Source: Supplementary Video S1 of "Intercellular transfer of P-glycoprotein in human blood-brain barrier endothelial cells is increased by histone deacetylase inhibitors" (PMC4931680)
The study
The authors use the human brain capillary endothelial cell line hCMEC/D3, a model of the blood-brain barrier, to study how the drug efflux pump P-glycoprotein (Pgp) behaves when cells that make a fluorescent version of it are grown together with cells that do not.

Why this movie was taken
It is the long-term live recording of the co-culture. Donor cells (hCMEC/D3-MDR1-EGFP) carry a doxycycline-inducible Pgp-EGFP fusion, shown in green; they were seeded with an equal number of wild-type hCMEC/D3 recipient cells, which do not make the fusion. Only the green channel is shown (488 nm excitation), so recipients have no colour of their own here. No drug treatment is mentioned for this movie. It was filmed with an inverted fluorescence microscope inside an incubator, stated as one image every 10 min for 48 h; the printed date and clock span about 50 h. Single panel; scale bar 200 µm. Coloured arrows were added by the authors to mark places of interest.

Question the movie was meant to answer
Where is the Pgp-EGFP signal over two days of co-culture, does it stay with the donor cells, and if not, how does it move?

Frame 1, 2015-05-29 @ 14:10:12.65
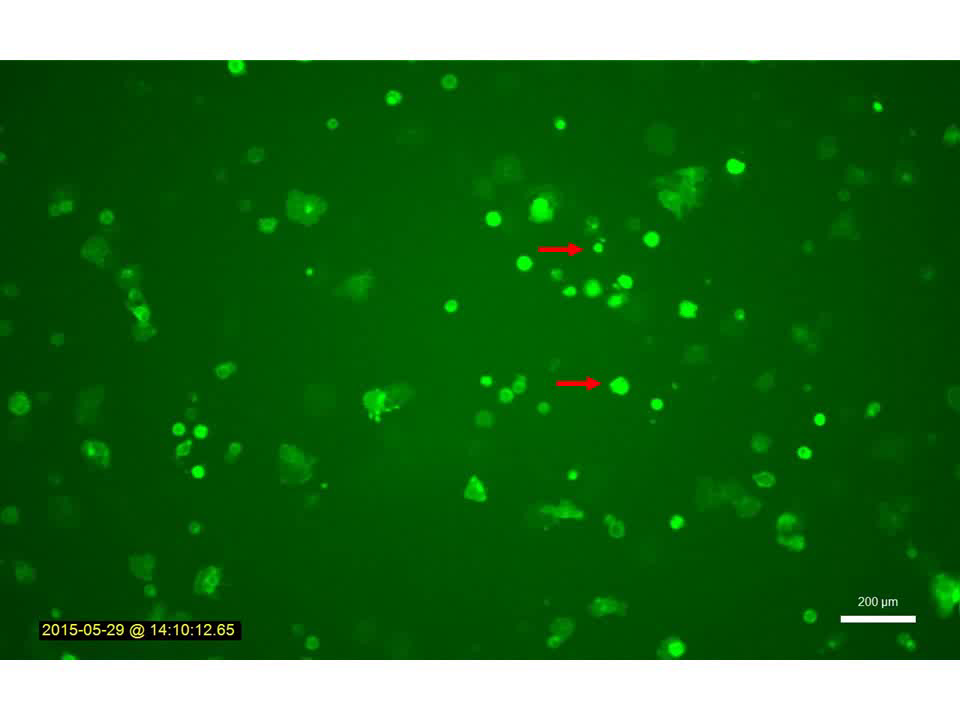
Brain capillary endothelial cells form the blood-brain barrier, and P-glycoprotein (Pgp) helps them keep drugs out: this ATP-driven transporter sits in the plasma membrane, mainly on the blood-facing side in vivo, and pumps many lipophilic compounds outward. Pgp is a multispanning membrane protein made at the ER and carried through the Golgi in vesicles, so it should not simply diffuse from cell to cell. Fluorescence appearing in a recipient would imply transfer of membrane, for instance by direct contact, tubes or shed vesicles, or uptake of donor debris. The co-culture asks whether this happens.

The culture now looks recently seeded and sparse, well short of a barrier-like monolayer. Many Pgp-EGFP-bearing cells are compact, round and intense, while others have flattened into broader, dimmer shapes, some in small clusters. Rounding concentrates the label along the light path, so brightness does not report expression alone; induction probably also varies between donors. Some round cells may be incompletely attached, dividing or dying, which one frame cannot separate. The upper arrowed body is only about 24 µm across, against nearly 40 µm for larger round donors, so it could be a small cell or a large donor fragment. Still smaller particles lie beside it and beside a few cells, and could be vesicles or debris. Recipients presumably occupy some of the dark gaps, but faint cells cannot be assigned as recipients, and no transfer is demonstrated yet.

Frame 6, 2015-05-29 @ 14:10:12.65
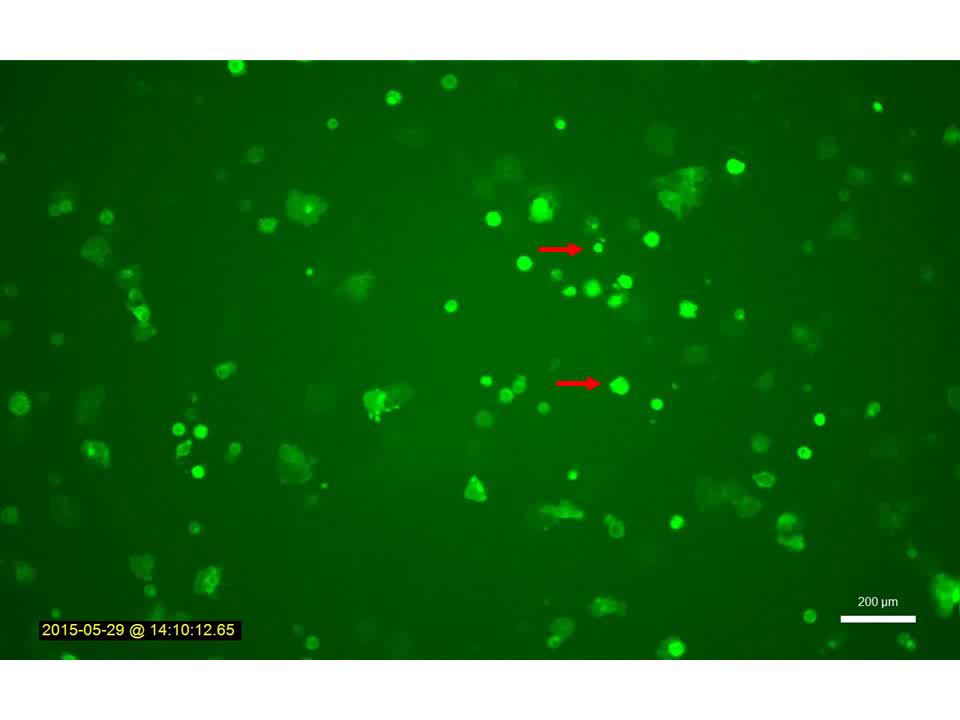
The co-culture has not advanced: the clock still reads 14:10:12, so this is the same moment held on screen, and every donor cell, cluster and small particle keeps its place and shape. The stillness therefore says nothing about whether the cells are motile or whether Pgp-EGFP stays put, and the slight differences in faint cells are compression, not protein gained or lost.

The held view does give a baseline for where donors keep the pump. Several flattened cells show a brighter patch or ring around a dimmer centre, which fits a membrane protein excluded from the nucleus and probably held partly in perinuclear ER, Golgi or endosomes as well as at the surface, though this magnification cannot separate those pools. Both arrowed cells and the particles beside the upper one are unchanged, so there is still no evidence of transfer.

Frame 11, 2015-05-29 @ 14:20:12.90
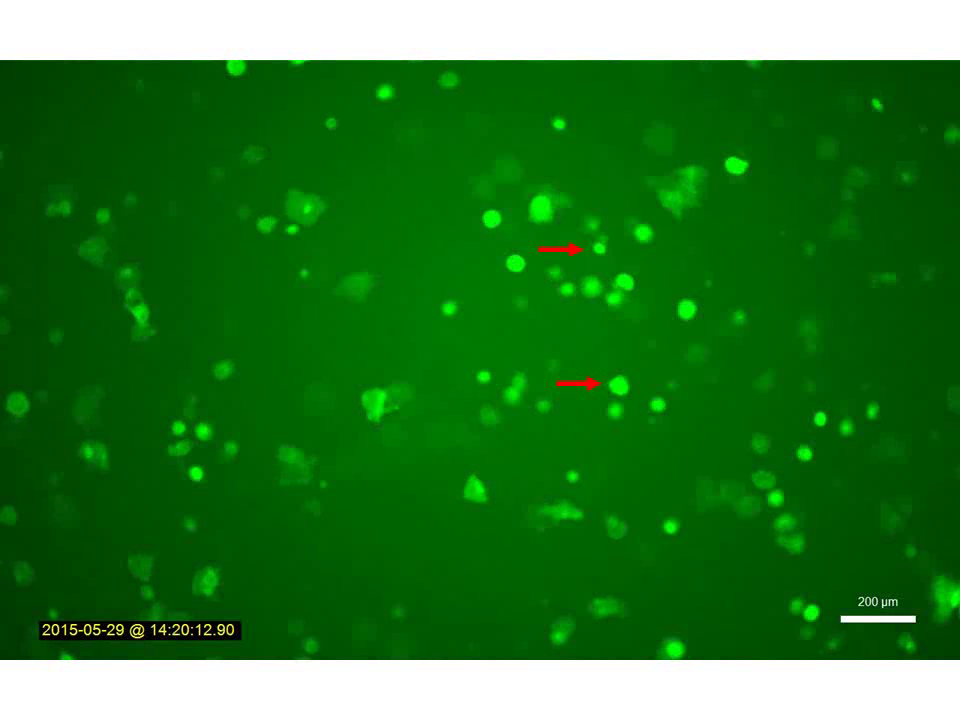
The donor cells are still settling and attaching. Flattened Pgp-EGFP cells hold their positions, whereas several round ones have shifted, some by roughly 20 µm in ten minutes. That is fast for endothelial crawling, which needs integrin adhesions and actin-driven protrusion, so these cells are probably loosely attached and being carried by the medium.

Bright round cells have also appeared in previously empty places, including just below the lower arrowed cell and among the cells toward the right. Ten minutes is too short for a recipient to become this bright by gradual uptake, and new EGFP must also fold and mature. Donors drifting in or sinking from suspension is the simpler explanation, so new fluorescence in a dark gap is not by itself evidence of transfer.

Both arrowed cells keep their places. The particles beside the upper one are less distinct, but many cells have blurred with a focus change, so neither uptake nor dispersal can be inferred.

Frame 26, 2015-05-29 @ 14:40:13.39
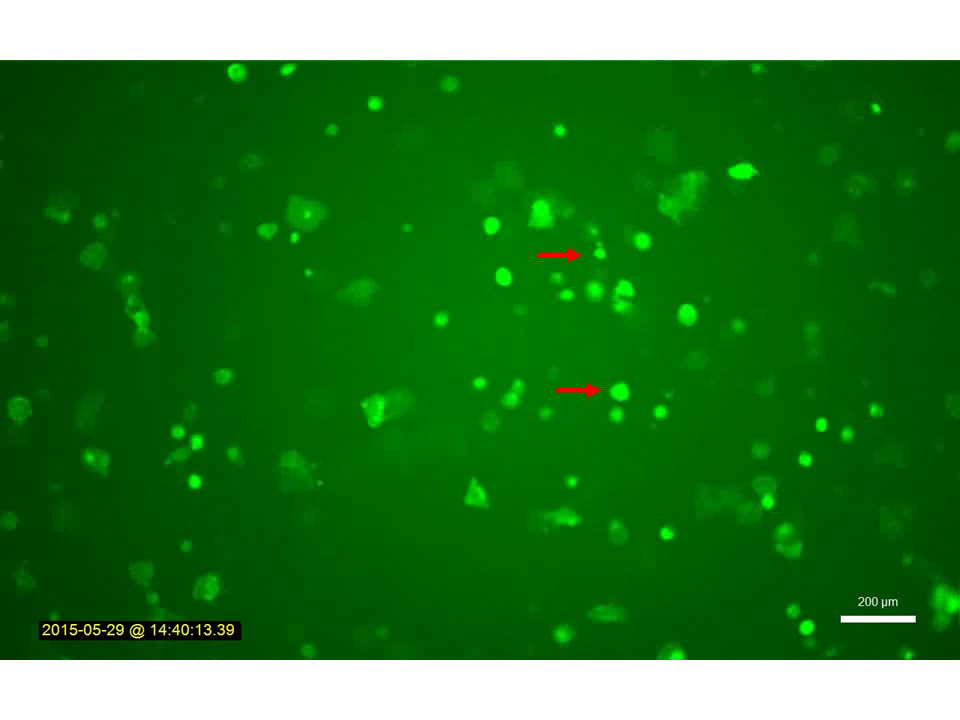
The donor cells are moving from settling to anchoring. Near the upper arrow, one bright round cell has become wider than tall, with pointed ends, and another has a broadened base. This probably marks early spreading, as integrin adhesions form and actin pushes the membrane outward.

Other round donors are still loose. Several slide in roughly the same direction relative to their flattened neighbours, the fastest by 35-40 µm in 20 minutes. That shared heading and speed fit medium flow better than independent crawling.

This drift also brings cells together: a bright round cell now touches or overlaps a dim one toward the lower right. Contact could allow membrane exchange, but the dim cell has not visibly brightened and may itself be a weakly expressing donor.

The particles beside the upper arrowed cell are distinct again, so their earlier fading was probably focus, not uptake. They could be blebs, shed vesicles or debris; transfer is still not shown.

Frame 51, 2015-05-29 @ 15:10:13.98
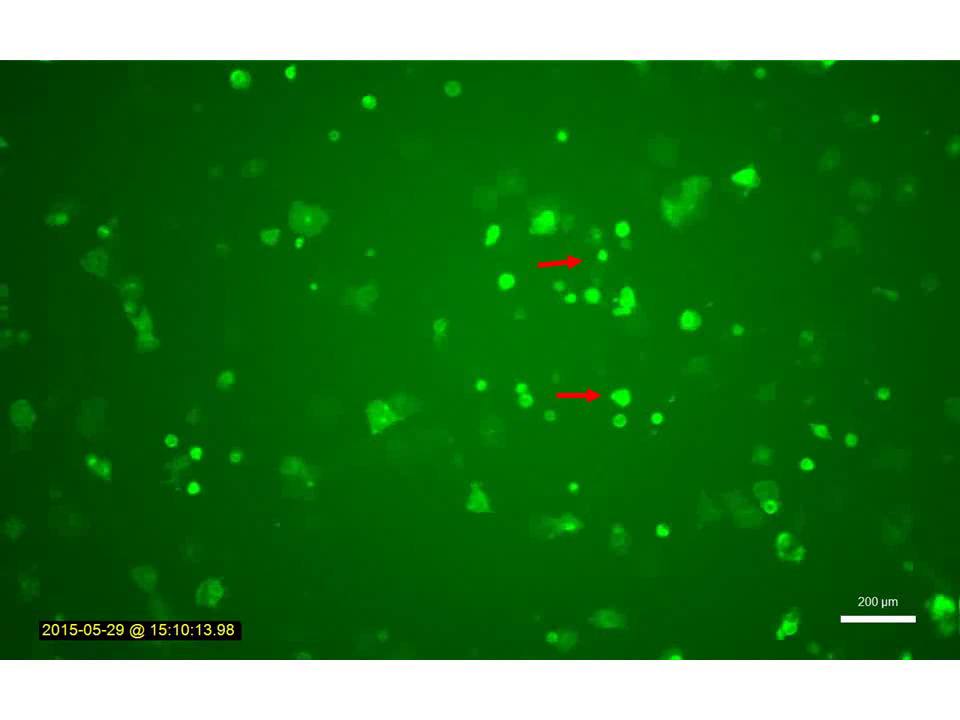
Donor cells are now gripping the substrate more firmly. Several round cells, including those beside the lower arrowed cell, nearly keep pace with flattened neighbours as the whole field shifts slightly. The arrowed cell has become more angular, and a round cell at the right has drawn out pointed ends, as expected when actin protrusions anchor through integrins. A bright round cell above the upper arrow still jumped about 40 µm in the last ten minutes, so some donors remain loose.

Pgp-EGFP now outlines several round cells as a bright rim around a dimmer centre, fitting a transporter at or near the plasma membrane; sharper focus probably helps reveal it.

The bright-dim pair toward the lower right has stayed in contact or overlap for 30 minutes without the dim cell clearly brightening. The particle touching the upper arrowed cell is no longer distinct, but whether it was reabsorbed, shed or lost from focus is unclear. Transfer remains undemonstrated.

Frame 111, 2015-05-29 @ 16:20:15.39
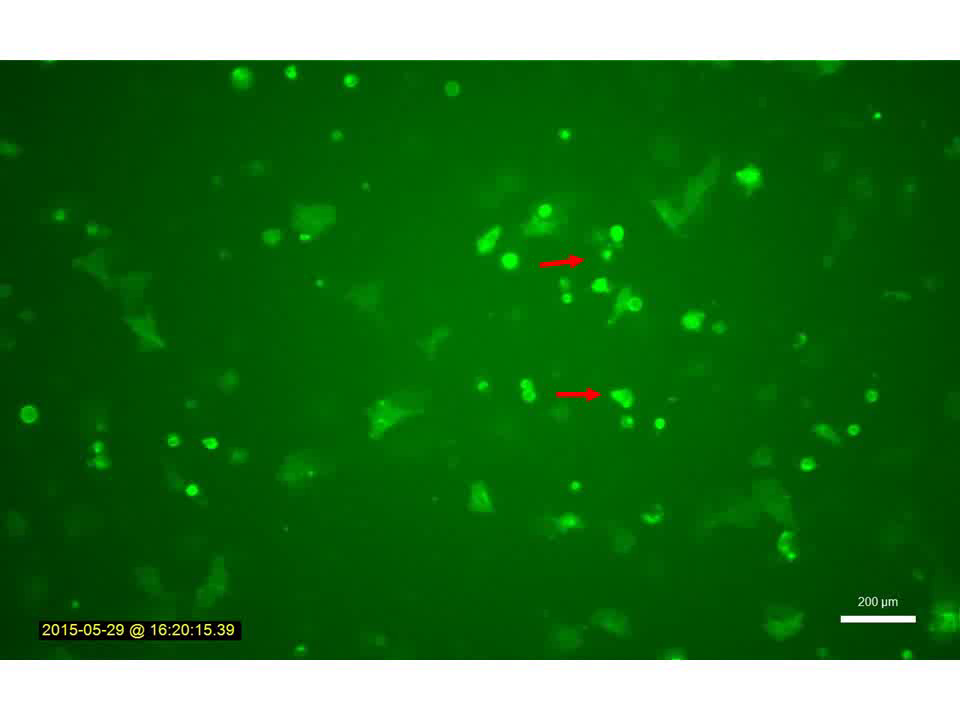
Donor cells have passed from anchoring to active spreading. A clump above and right of the upper arrow has stretched into a long, V-shaped form, and several compact cells have become thin, angular sheets. Actin-driven protrusion on new adhesions probably drives this. Spreading cells look dimmer because the same Pgp-EGFP covers more area in a thinner body, so the dimming need not mean lost protein.

Below the upper arrow, one bright mass has resolved into a spreading, tailed cell and a round neighbour still touching it. Division is possible, but a separating aggregate is equally plausible.

In the bright-dim pair toward the lower right, the round donor broadened in place from about 15:20 and within 20 minutes had merged into the faint sheet beside it. Its fluorescence thinned out over its own spreading area, so the wider faint sheet here is a donor flattening against its neighbours, not a partner acquiring Pgp.

Near the upper arrow, a larger round donor has closed on the arrowed body since about 16:00 until they nearly touch. The lower arrowed cell has extended toward its neighbour. Both create opportunities for exchange, but neither shows Pgp-EGFP crossing.

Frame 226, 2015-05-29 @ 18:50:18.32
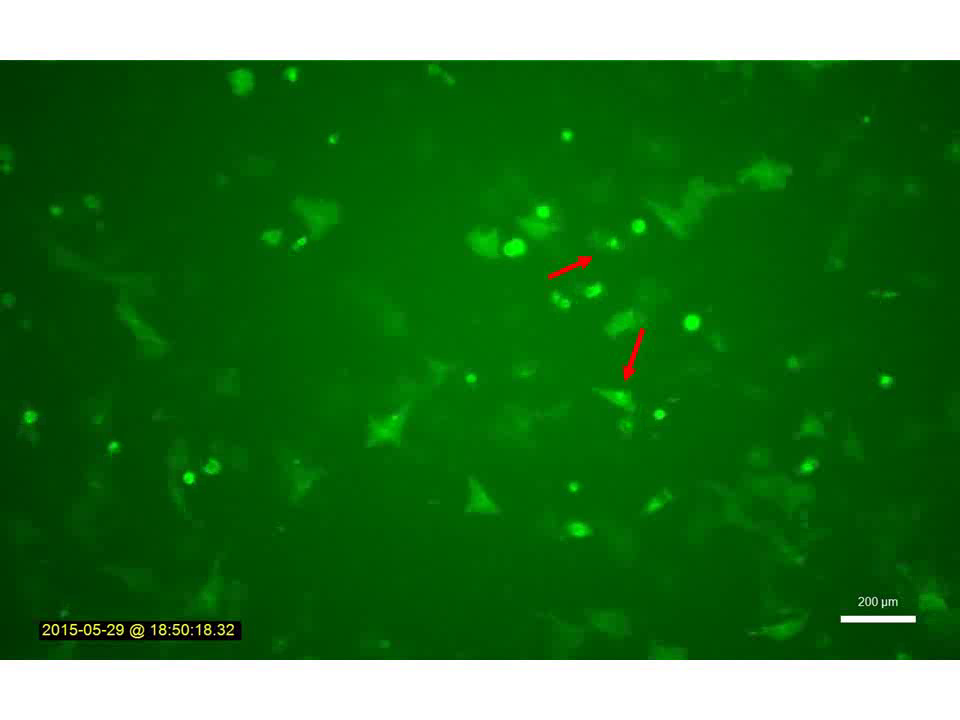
Donor cells are moving from spreading into polarised crawling shapes, and some are probably starting to divide. The lower arrowed cell went from compact to triangular, then by about 17:40 drew out a pointed process away from its two round neighbours, and it has largely kept that shape. Such asymmetry usually reflects actin protrusion at one end with contraction and adhesion at the other.

Right of the arrowed cells, one donor flattened into an irregular sheet until about 18:10, then rounded into a bright sphere by 18:30. Re-rounding after spreading fits mitotic entry, when adhesions are dismantled and cortical tension rises, though detachment or death remains possible. Another round donor left of the upper arrow has become oval, perhaps dividing.

At the upper arrow, the large round donor stayed against the small arrowed body for about an hour, then sprang roughly 75 µm away between 17:10 and 17:20. That is too quick for crawling and suggests a still-loose cell breaking free. The arrowed body remains as a bright spot on a faint spread body, but it was already bright before the donor came, so it was not deposited by this contact. It could be a recipient carrying donor material, or a dim donor with its own bright compartment, as these cells also hold Pgp-EGFP in endolysosomes (PMC8330100). Transfer remains unproven.

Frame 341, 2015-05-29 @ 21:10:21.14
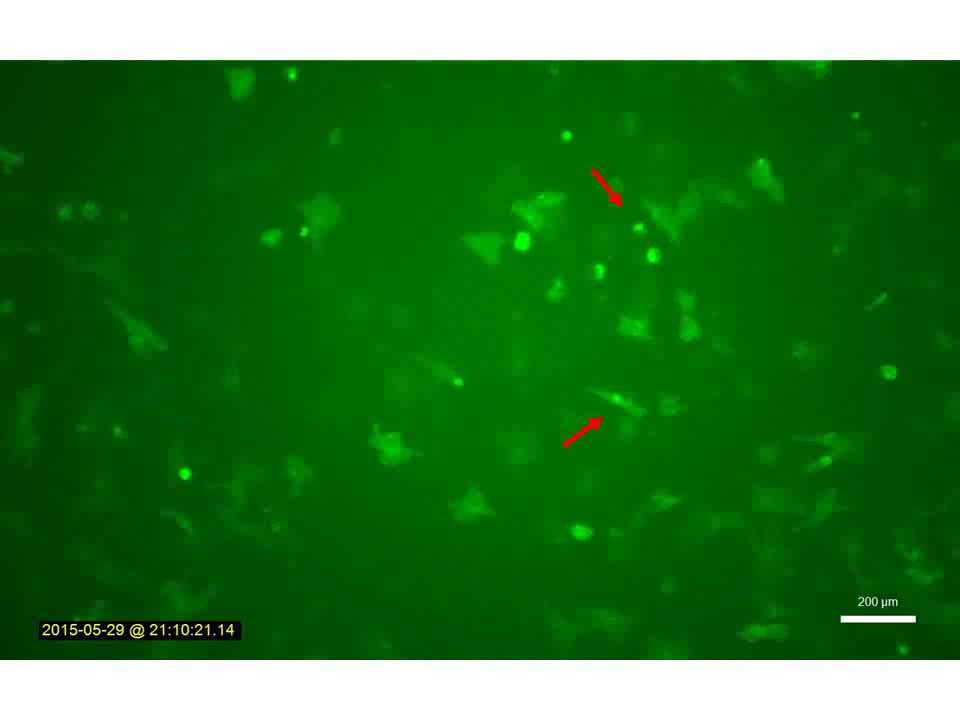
Donor cells are still flattening, and the re-rounded cell right of the arrowed cells has now divided: it was a smooth sphere at 19:10, a bright two-lobed bar by 19:20, as expected when a cell elongates and cleaves, then respread as a block from 19:40, became two-lobed again by 20:40 and is now two adjoining bodies, almost certainly daughters. Division would pass existing Pgp-EGFP to both, adding fluorescent cells without transfer. Below, another donor rounded with a bright rim, then reflattened within roughly an hour; two daughters are not resolved.

The lower arrowed cell has stretched into a spindle with an increasingly distinct bright spot near its middle, perhaps a perinuclear ER, Golgi or endolysosomal pool, or attached material.

The upper arrowed spot has travelled about 80 µm without clear contact with the round donor, while its faint body became indistinct. A dim cell could be carrying it, but it may be a small donor or fragment. Left of the lower arrow, a compact bright body now sits at the tip of a faint elongated cell, another possible exchange site; transfer remains unproven.

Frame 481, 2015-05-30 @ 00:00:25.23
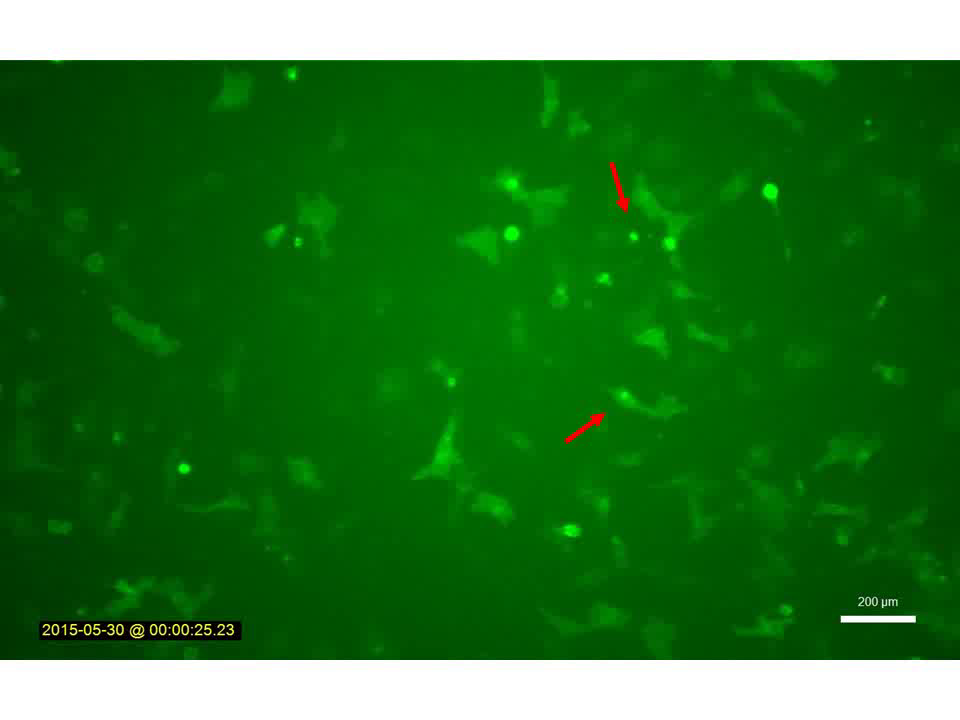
The donor cells are now well anchored and crawling, so contacts increasingly come from their own movement rather than drift. The spindle at the lower arrow lengthened toward its dim neighbour and by about 23:30 a faint process reached it; the two now form one continuous-looking band. Its bright Pgp-EGFP spot sits at the far end from this contact, so the spot is not visibly crossing. Touching, overlap or a membrane bridge would look alike here.

Near the upper arrow, the round donor has closed on the foot of the Y-shaped spread cell and now touches or overlaps it. The arrowed spot remains separate and looks smaller, with faint particles around it at times, consistent with fragmentation or shedding.

Farther right, a spread donor rounded up around 22:40 and now trails a thin fluorescent strand nearly 200 µm long. This is probably a retraction fibre left as adhesions released, before division or detachment, though it shows how Pgp-bearing membrane can extend far from a cell body. Transfer is still unproven.

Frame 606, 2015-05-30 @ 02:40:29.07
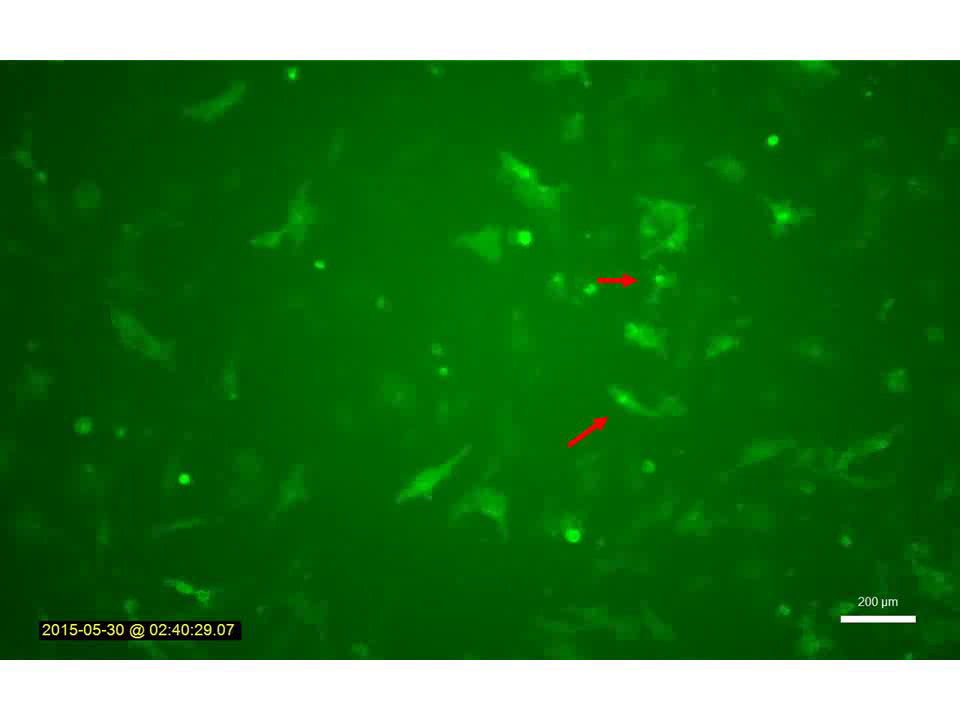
Donor cells are now rearranging mainly through crawling, rounding and respreading, which creates new contacts. The dim cell below the Y-shaped donor seems to reach for the upper arrowed Pgp-EGFP spot. Between 01:40 and 02:00 it drew out a thin process whose tip came close to the spot; the process then shortened, the two bordered each other by about 02:20, and the spot now lies on or within the cell's faint, branched outline. The spot moved about 110 µm from 01:20 to 02:40, so the cell may have caught it by adhesion and drawn it in. This makes the dim cell a candidate for acquiring donor material, by adhesion or endocytosis of a fragment. However, overlap in depth would look the same, and the cell was already faintly fluorescent, so it may be a weak donor; neither uptake nor Pgp insertion into its membrane is shown.

The round donor beside the Y-shaped cell moved up along it, then lost its distinct shape between 01:20 and 01:50 as a broad ring-like cluster formed, probably by spreading against its neighbour.

The strand-trailing donor respread into a star shape, favouring reattachment over death, without two resolved daughters.

At the lower arrow, the spindle-neighbour contact persists, but the bright spot has not crossed; the spindle has instead extended a tip the opposite way.

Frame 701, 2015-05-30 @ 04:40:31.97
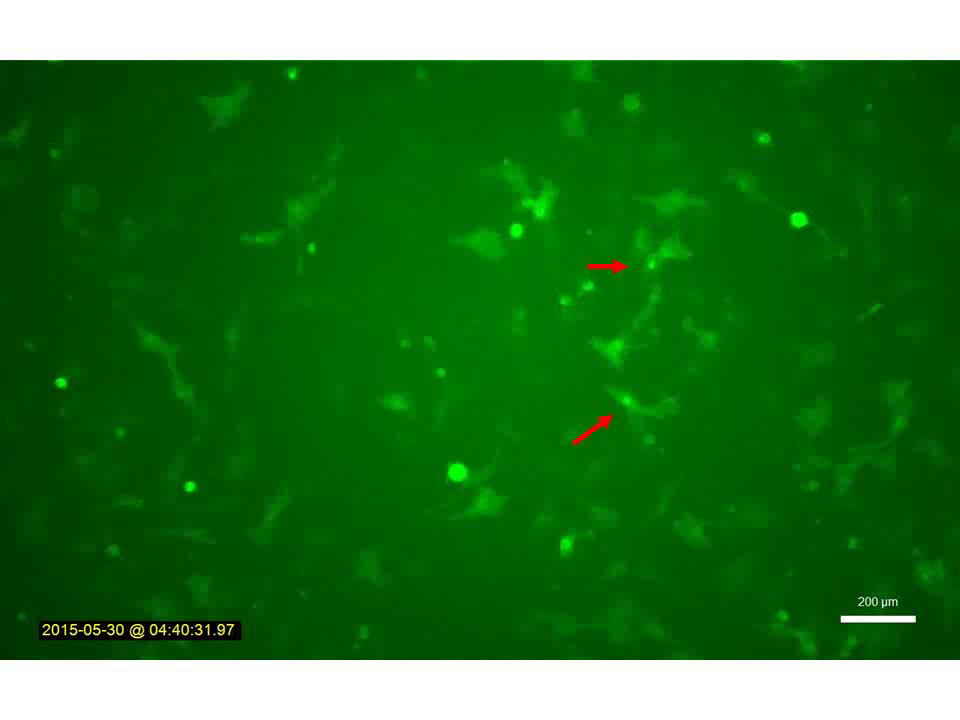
Contacts between Pgp-EGFP cells are being made and broken as they crawl, and the upper arrowed spot has passed from one cell's process to another's. It sat on or beside the dim branched cell until about 03:40. By 04:00 a process from the fluorescent cell above had reached it, while a faint strand still joined it to the dim cell. The strand was gone by 04:10, leaving the spot at the tip of the upper process, which then shortened and drew it against that cell by 04:40. This argues against stable uptake by the dim cell and fits a particle adhering to cell surfaces and being tugged between them; entry into either cell is not shown. The dim cell has meanwhile stretched toward the donor below it.

The ring-like cluster pulled apart into separate cells from about 03:20, fitting neighbours separating, though division is possible.

Left of the lower arrow, a spindle donor shortened, then became a bright sphere by 04:40, probably entering mitosis. The star-shaped donor farther right also rounded, leaving thin strands that resemble retraction fibres. Its two roundings about six hours apart are unlikely both to be mitoses.

The lower arrowed contact persists, with its bright spot still in the spindle.

